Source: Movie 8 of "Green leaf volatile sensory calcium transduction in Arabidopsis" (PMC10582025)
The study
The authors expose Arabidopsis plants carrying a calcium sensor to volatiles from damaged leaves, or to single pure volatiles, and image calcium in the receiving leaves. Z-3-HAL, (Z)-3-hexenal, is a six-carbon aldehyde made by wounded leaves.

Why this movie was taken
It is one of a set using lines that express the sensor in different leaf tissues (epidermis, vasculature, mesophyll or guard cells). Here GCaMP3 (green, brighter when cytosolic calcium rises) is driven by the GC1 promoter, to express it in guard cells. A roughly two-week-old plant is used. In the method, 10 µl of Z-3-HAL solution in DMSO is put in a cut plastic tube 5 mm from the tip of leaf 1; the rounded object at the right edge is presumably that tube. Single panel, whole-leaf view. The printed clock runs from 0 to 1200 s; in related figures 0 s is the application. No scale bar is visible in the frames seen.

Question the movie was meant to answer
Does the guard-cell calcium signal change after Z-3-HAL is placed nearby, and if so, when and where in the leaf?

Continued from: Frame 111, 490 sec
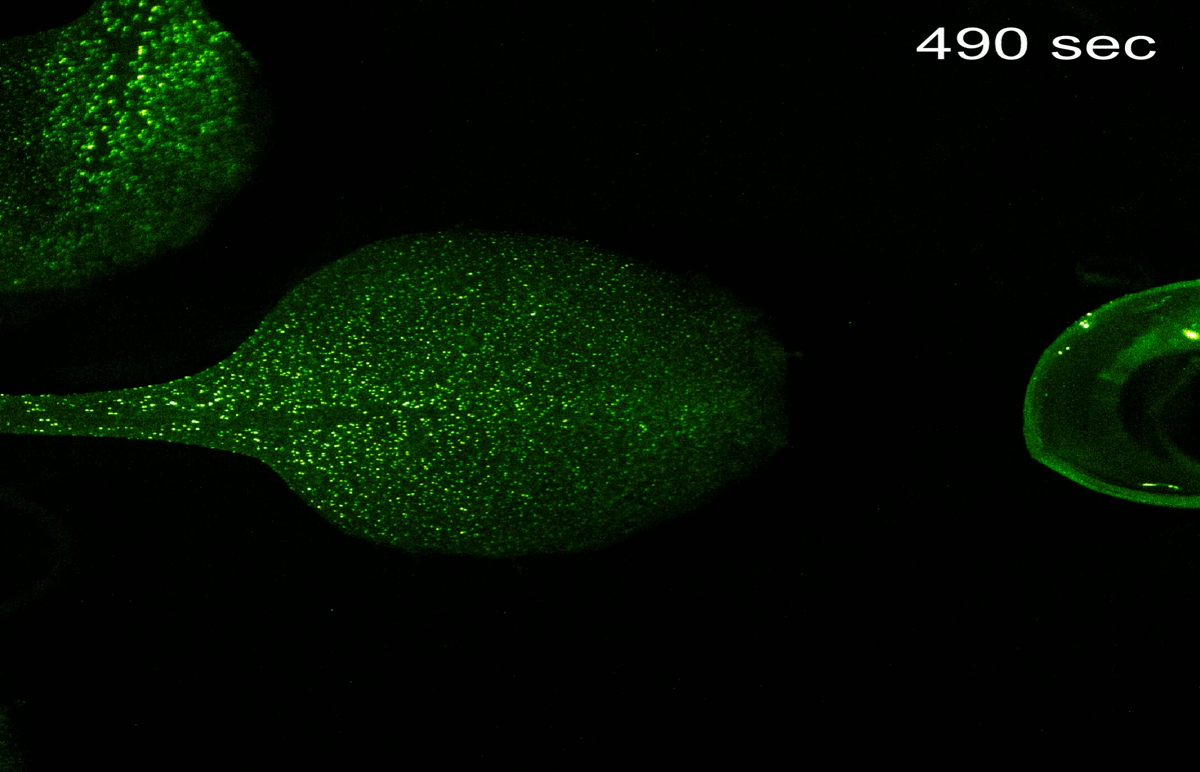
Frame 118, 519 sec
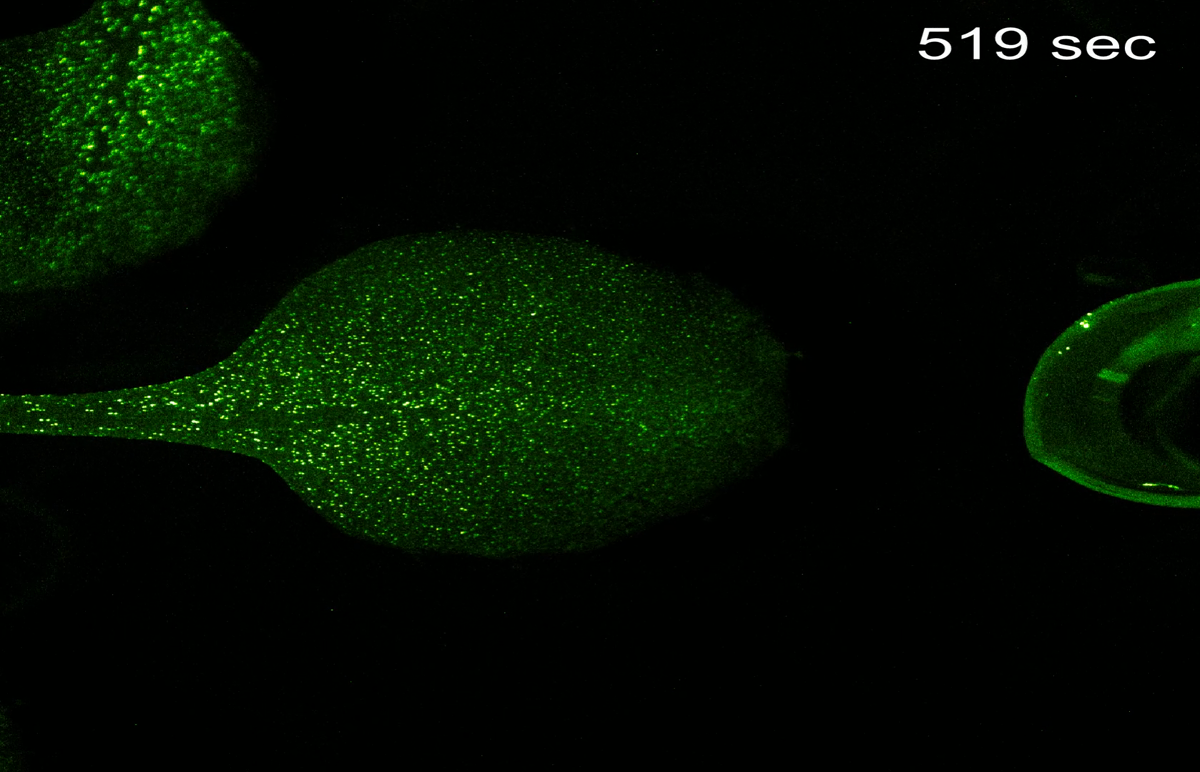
Guard cells on the exposed blade and its petiole hold their raised calcium for another 29 s. The same GCaMP3 points stay bright from petiole to blade base, and the distal blade remains dimmer. The whole exposed leaf looks slightly darker than before 485 s, but so does the tube, so this remains a lighting change and not faster clearance. The partial recovery is still ordered as activation was: points near the tip have lost most of their rise, those at the base less, and those in the petiole almost none.

On the neighbouring leaf, stomata stay as bright and as sharp as before and the leaf does not move. Its guard cells are therefore still at their plateau, several minutes behind the tip.

In other work, guard-cell calcium kept high for minutes can drive ion loss and stomatal closure, which would limit further entry of a volatile. Whether these stomata are closing cannot be told, because this sensor reports calcium and the pores are not resolved.

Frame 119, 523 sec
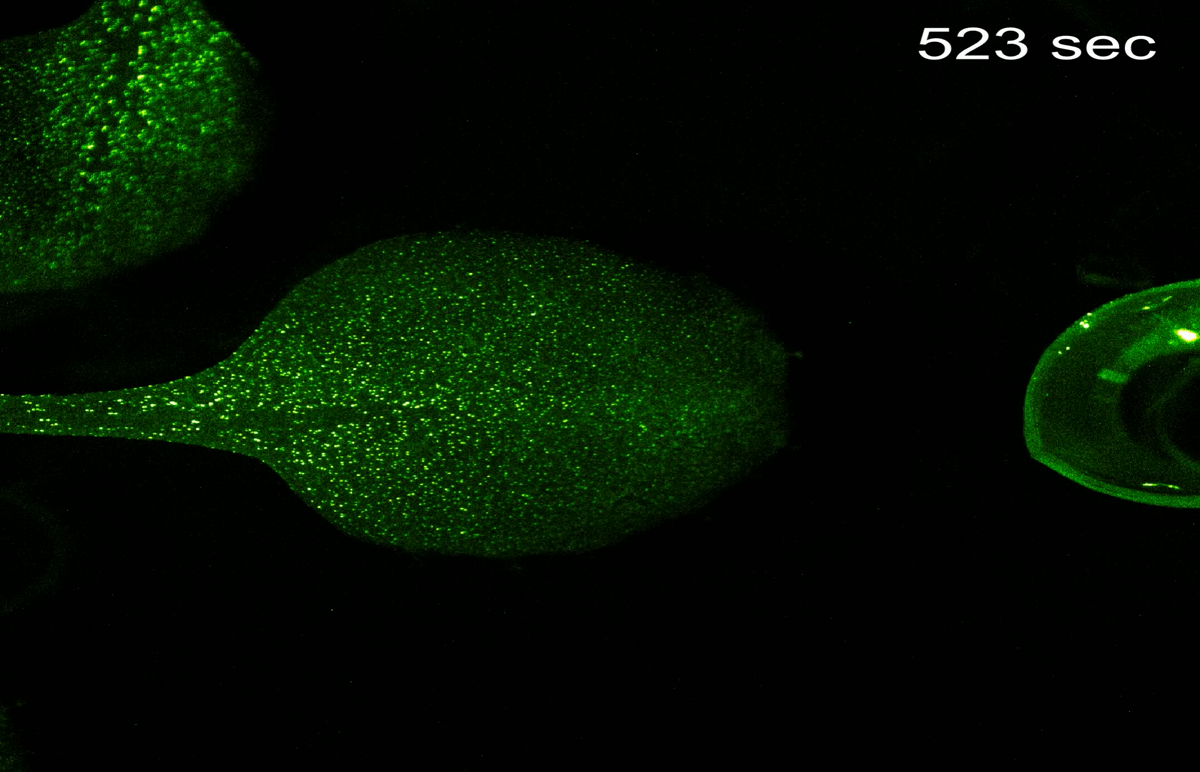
Guard cells on the exposed blade, petiole and neighbouring leaf keep their calcium raised over these 4 s, with no new recruitment or recovery. The blade and petiole brighten abruptly by about a tenth, but the tube, which contains no sensor, brightens in the same frame. This ends the dim spell that began at 485 s, so it is the lighting returning and not a synchronous calcium rise in hundreds of stomata.

The same GCaMP3 points stay bright from petiole to blade base, and the distal blade keeps its weaker points over a slightly stronger diffuse signal. On the neighbouring leaf, individual stomata remain sharp, in place and close to their peak, so its later response has not yet begun to recover.

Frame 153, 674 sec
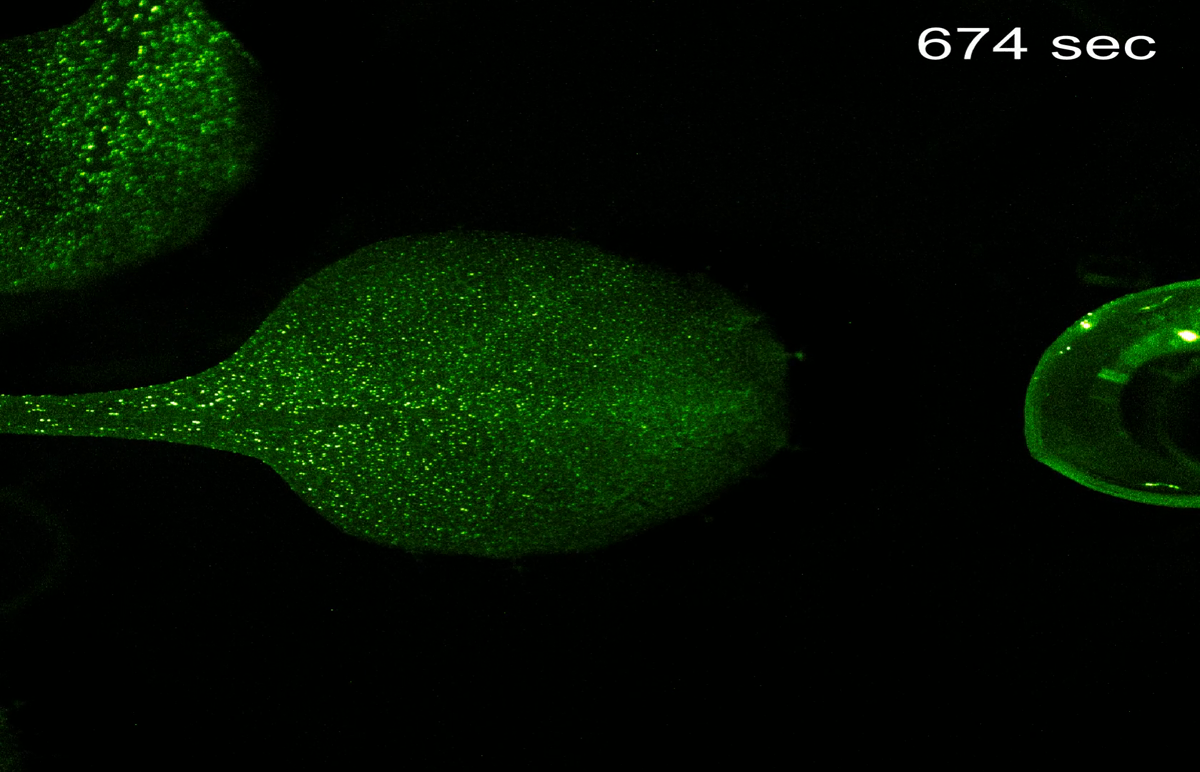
Guard cells across the middle and base of the exposed blade are lowering their calcium slowly. Many GCaMP3 points there fade gradually over these 151 s, and points in the petiole, which responded later, now start to fade too. A steady tube argues against falling illumination, though bleaching could contribute. Removal by pumps is probably slightly outpacing entry, as Z-3-hexenal runs down or the cells desensitise. On the neighbouring leaf, stomata stay sharp and at their highest level, so the leaf that responded last is the last to recover.

The distal tissue behaves differently. The diffuse signal that has been building since about 330 s strengthens steadily, most around the distal midrib, and makes separate points harder to pick out there. Small projections at the tip margin brighten with it. Defocus could not do this, because it spreads light without adding it. Weak sensor expression outside guard cells is possible: GC1 lines sometimes show it in epidermal cells (PMC2323621). But in companion recordings, lines with a vascular or an epidermal sensor develop a similar distal signal, so aldehyde-induced autofluorescence is the likelier source. It is not evidence of a second guard-cell rise.

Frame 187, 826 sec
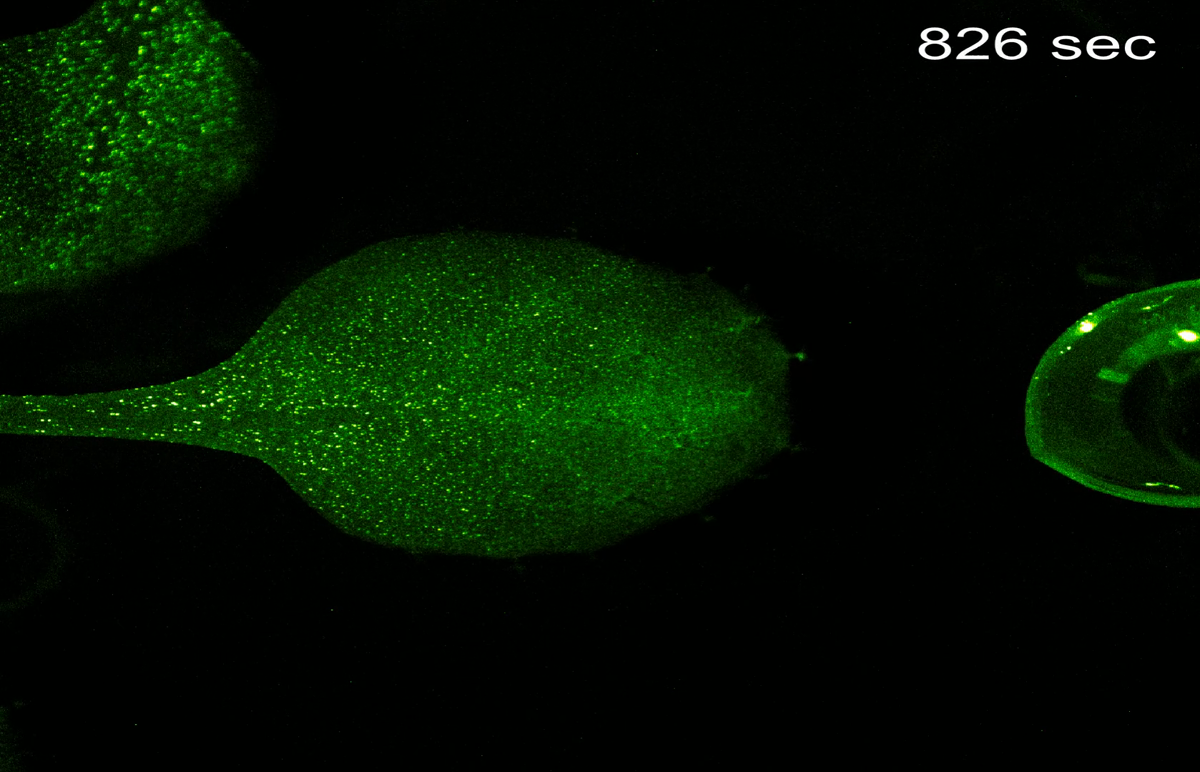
Guard cells over the blade base, middle and petiole continue to lower their calcium slowly, while those on the neighbouring leaf have barely begun to. GCaMP3 points on the exposed leaf fade gradually between 674 and 826 s, though many petiole stomata are still bright. On the neighbour they dim by only a few per cent and stay sharp, so that leaf remains near its plateau.

The tissue between stomata goes the other way. Its diffuse signal strengthens most around the distal midrib and is now spreading through mid-blade and faintly toward the base. The small structures on the tip margin become clearer over the same interval. They project beyond the leaf edge and some are branched, so they are trichomes, which are not guard cells. A signal rising in epidermis and trichomes together fits autofluorescence from aldehyde stress, and companion recordings with a vascular sensor show trichomes and tissue between the veins brightening in the same slow way. Leaky sensor expression outside guard cells cannot be excluded with one channel, but this glow should not be counted as guard-cell calcium.

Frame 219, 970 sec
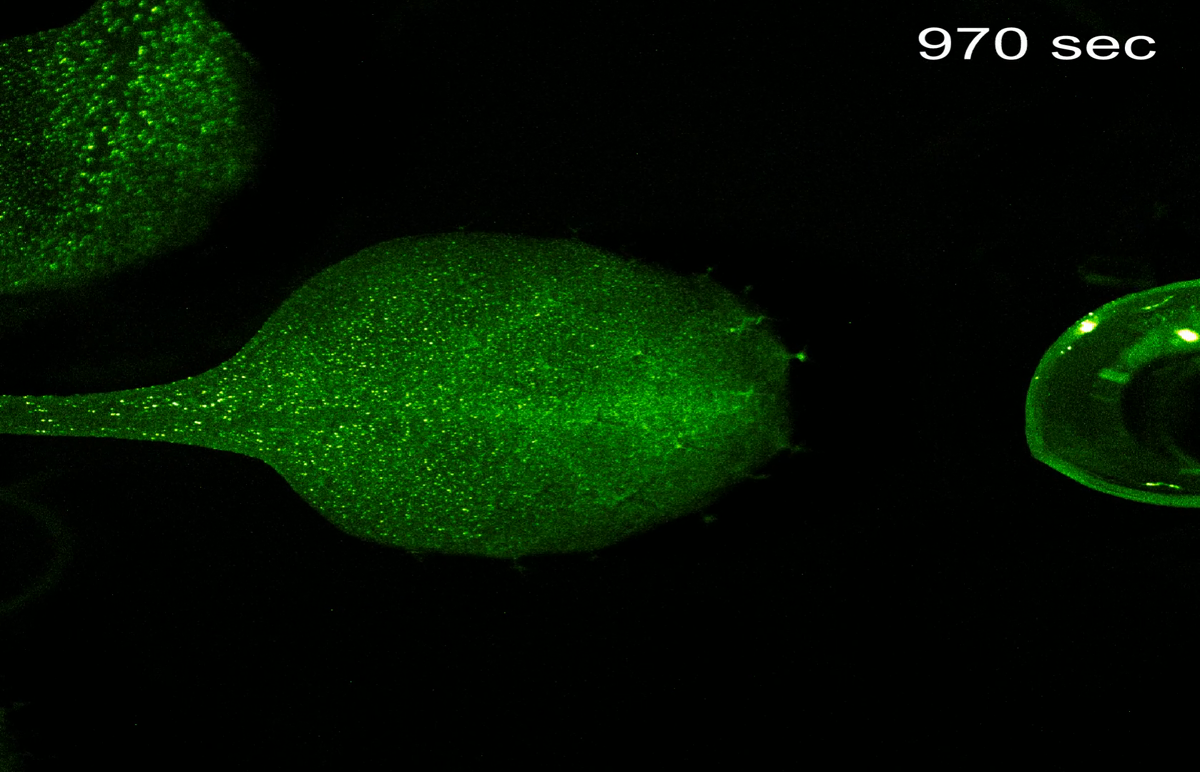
The tissue between the stomata keeps changing across the exposed leaf, while guard-cell calcium at the base declines only slightly. The diffuse signal is strongest around the distal midrib, but from 826 to 970 s it rises over the whole blade, reaching the base and faintly the petiole, and GCaMP3 points in mid-blade become harder to pick out. Trichomes along the margin also brighten; as they are not guard cells, this favours autofluorescence or sensor expression outside guard cells.

The glow follows the exposure gradient but advances much more slowly than the original calcium response, which crossed the blade within about four minutes. Its steady build-up probably reflects cumulative aldehyde effects, such as altered phenolics or chloroplasts, though a slow calcium rise in leaky-expressing cells remains possible. Several fine dark lines that become clearer distally start at bright trichome bases, so they are probably shadows of trichomes lying over the brightening epidermis.

Petiole stomata fade slowly but still stand out, and the neighbouring leaf barely changes and develops no comparable diffuse signal, consistent with its weaker exposure.

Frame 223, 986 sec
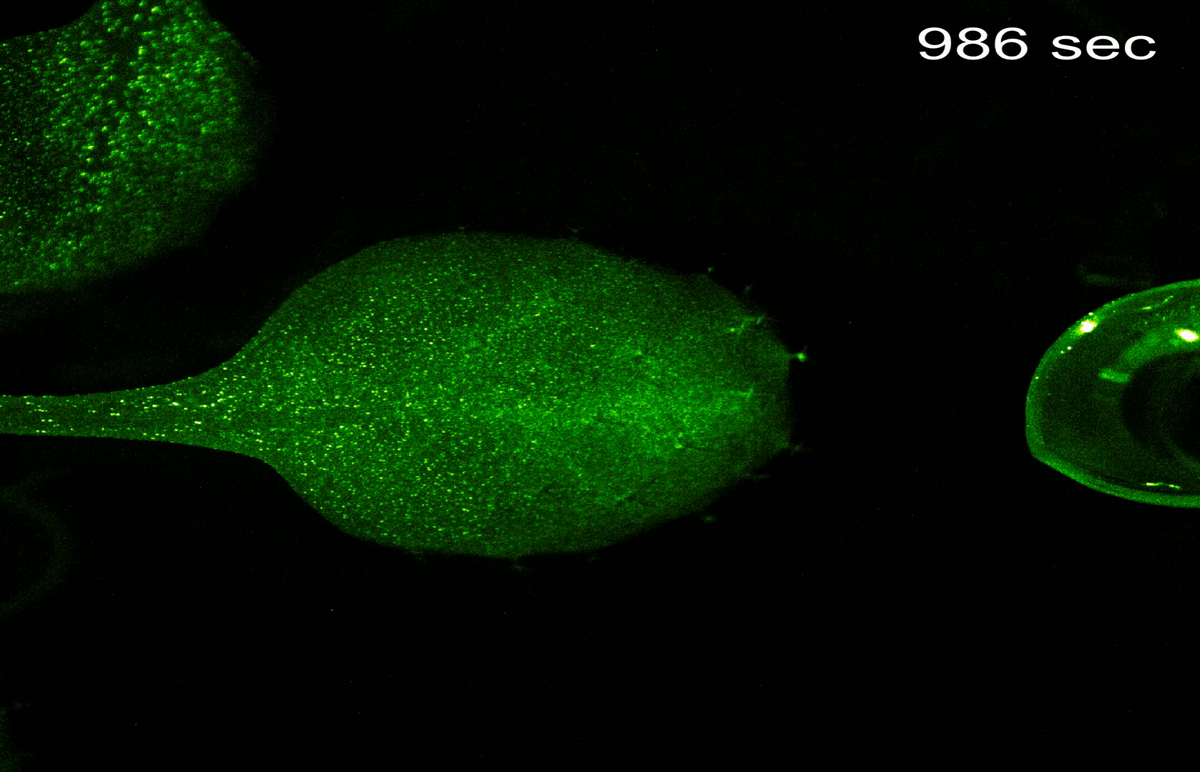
Guard cells do not visibly change state over these 16 s. The same GCaMP3 points stay bright along the petiole, at the blade base and on the neighbouring leaf. The diffuse signal gains only about one to two per cent, which is the pace of its slow build-up and hard to see between two frames.

This fits two slow processes: a gradual fall in guard-cell calcium, and a build-up of the diffuse signal over minutes. A fast calcium wave through the tissue between the stomata would probably have moved an edge noticeably in this time, so none is evident here. That is compatible with autofluorescence accumulating under aldehyde exposure, but a slow calcium rise in leaky-expressing cells would look equally still.

The fine dark lines in the distal half keep their positions beside the trichomes, as expected of fixed surface hairs and their shadows.

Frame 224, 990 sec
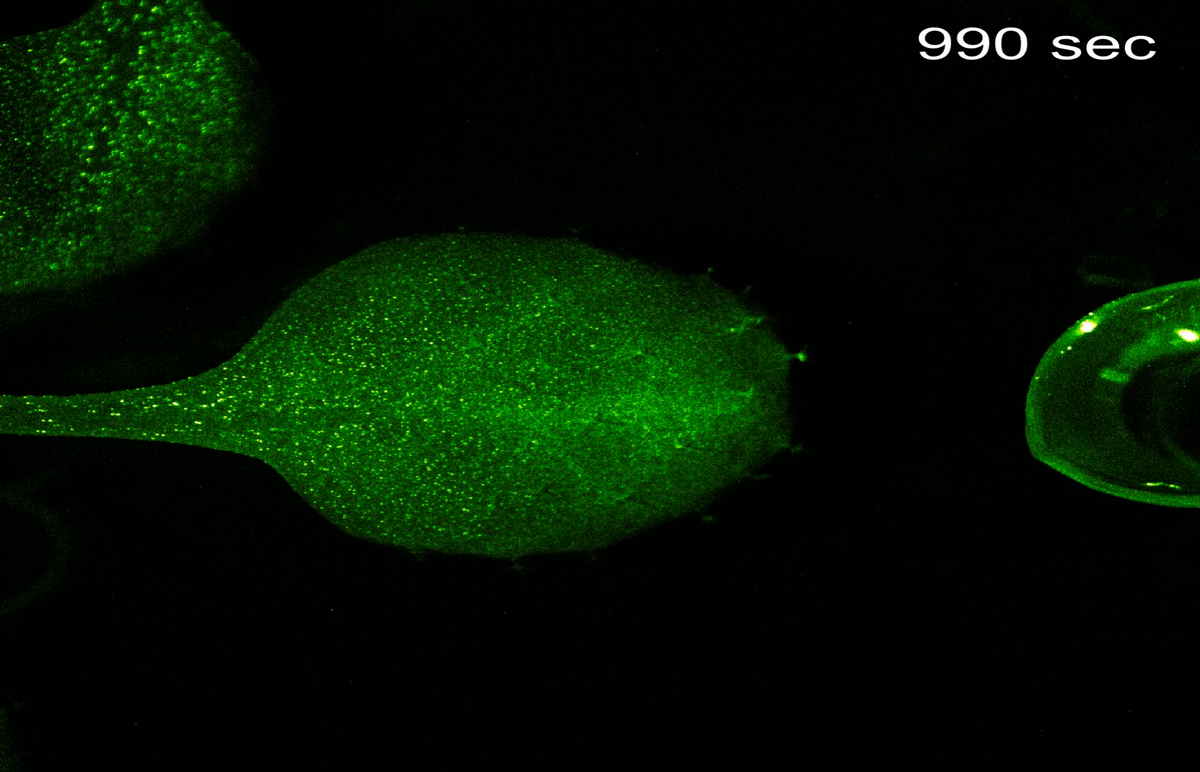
Guard cells and the tissue between them do not visibly change state over these 4 s. The same GCaMP3 points persist from the petiole through the basal half of the blade. The exposed leaf, the neighbouring leaf and the tube all dim together by a few per cent, so this is a change in lighting and not calcium clearance.

The exposed blade still holds two different states. Toward the base, individual stomata stand out, so their calcium is probably still above rest, although much of their rise has gone. Distally, the diffuse signal is bright enough to hide many points. Those that can still be followed have also faded well below their peak, so guard cells there have probably recovered substantially, but loss of sensor through aldehyde damage could look the same. The lasting response can be read with more confidence in the basal blade, the petiole and the neighbouring leaf, where points remain distinct.

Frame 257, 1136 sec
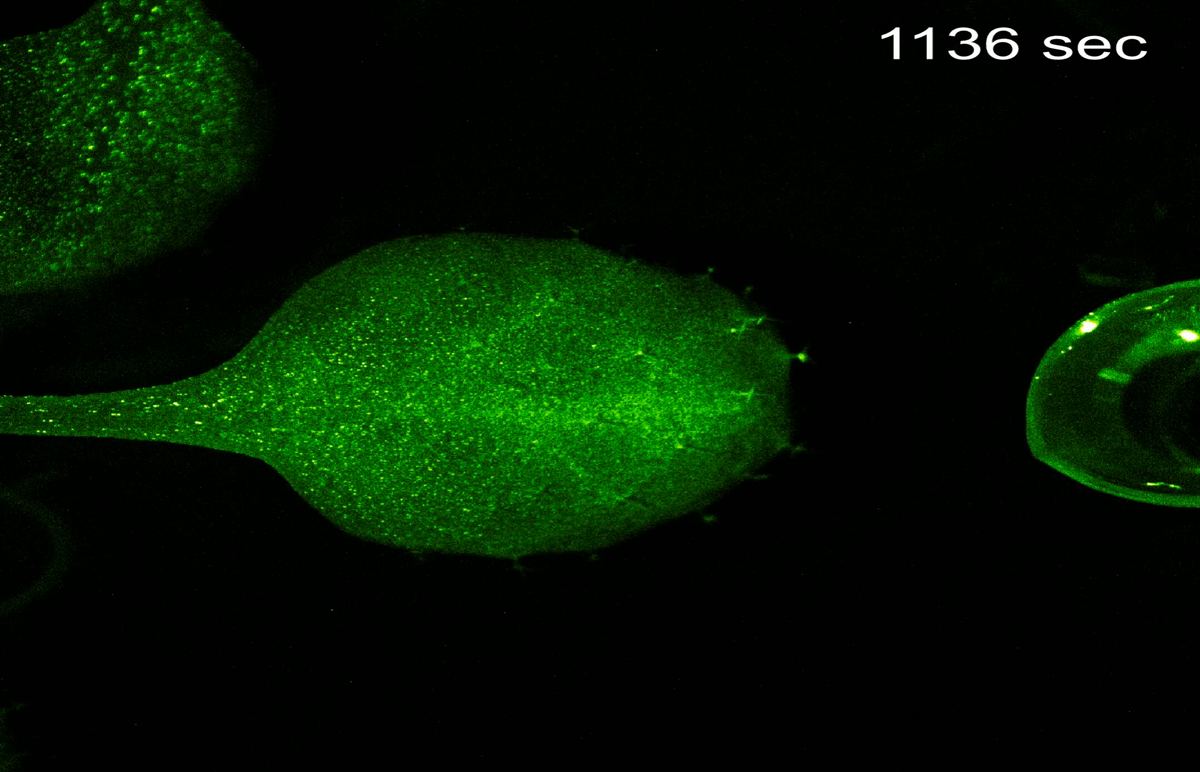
The tissue between the stomata continues its slow change over the whole exposed blade. From 990 to 1136 s the diffuse signal strengthens by about a fifth, still most around the distal midrib but also at the base, and faint branches resembling lateral veins stand out on both sides. Cells over or around the veins may react more strongly or express some sensor; alternatively, fewer chloroplasts there may let more autofluorescence escape. A vascular calcium signal is possible, but this slow, persistent build-up is unlike the fast waves known from wounding.

Guard cells continue clearing calcium at different stages. At the base and mid-blade their GCaMP3 points fade slightly. On the neighbouring leaf, which held its plateau longest, they now dim by roughly a fifth, a clear recovery, without any diffuse signal like that on the exposed leaf. The steady tube and the opposite trends argue against a general illumination change, though bleaching could contribute to the fading.

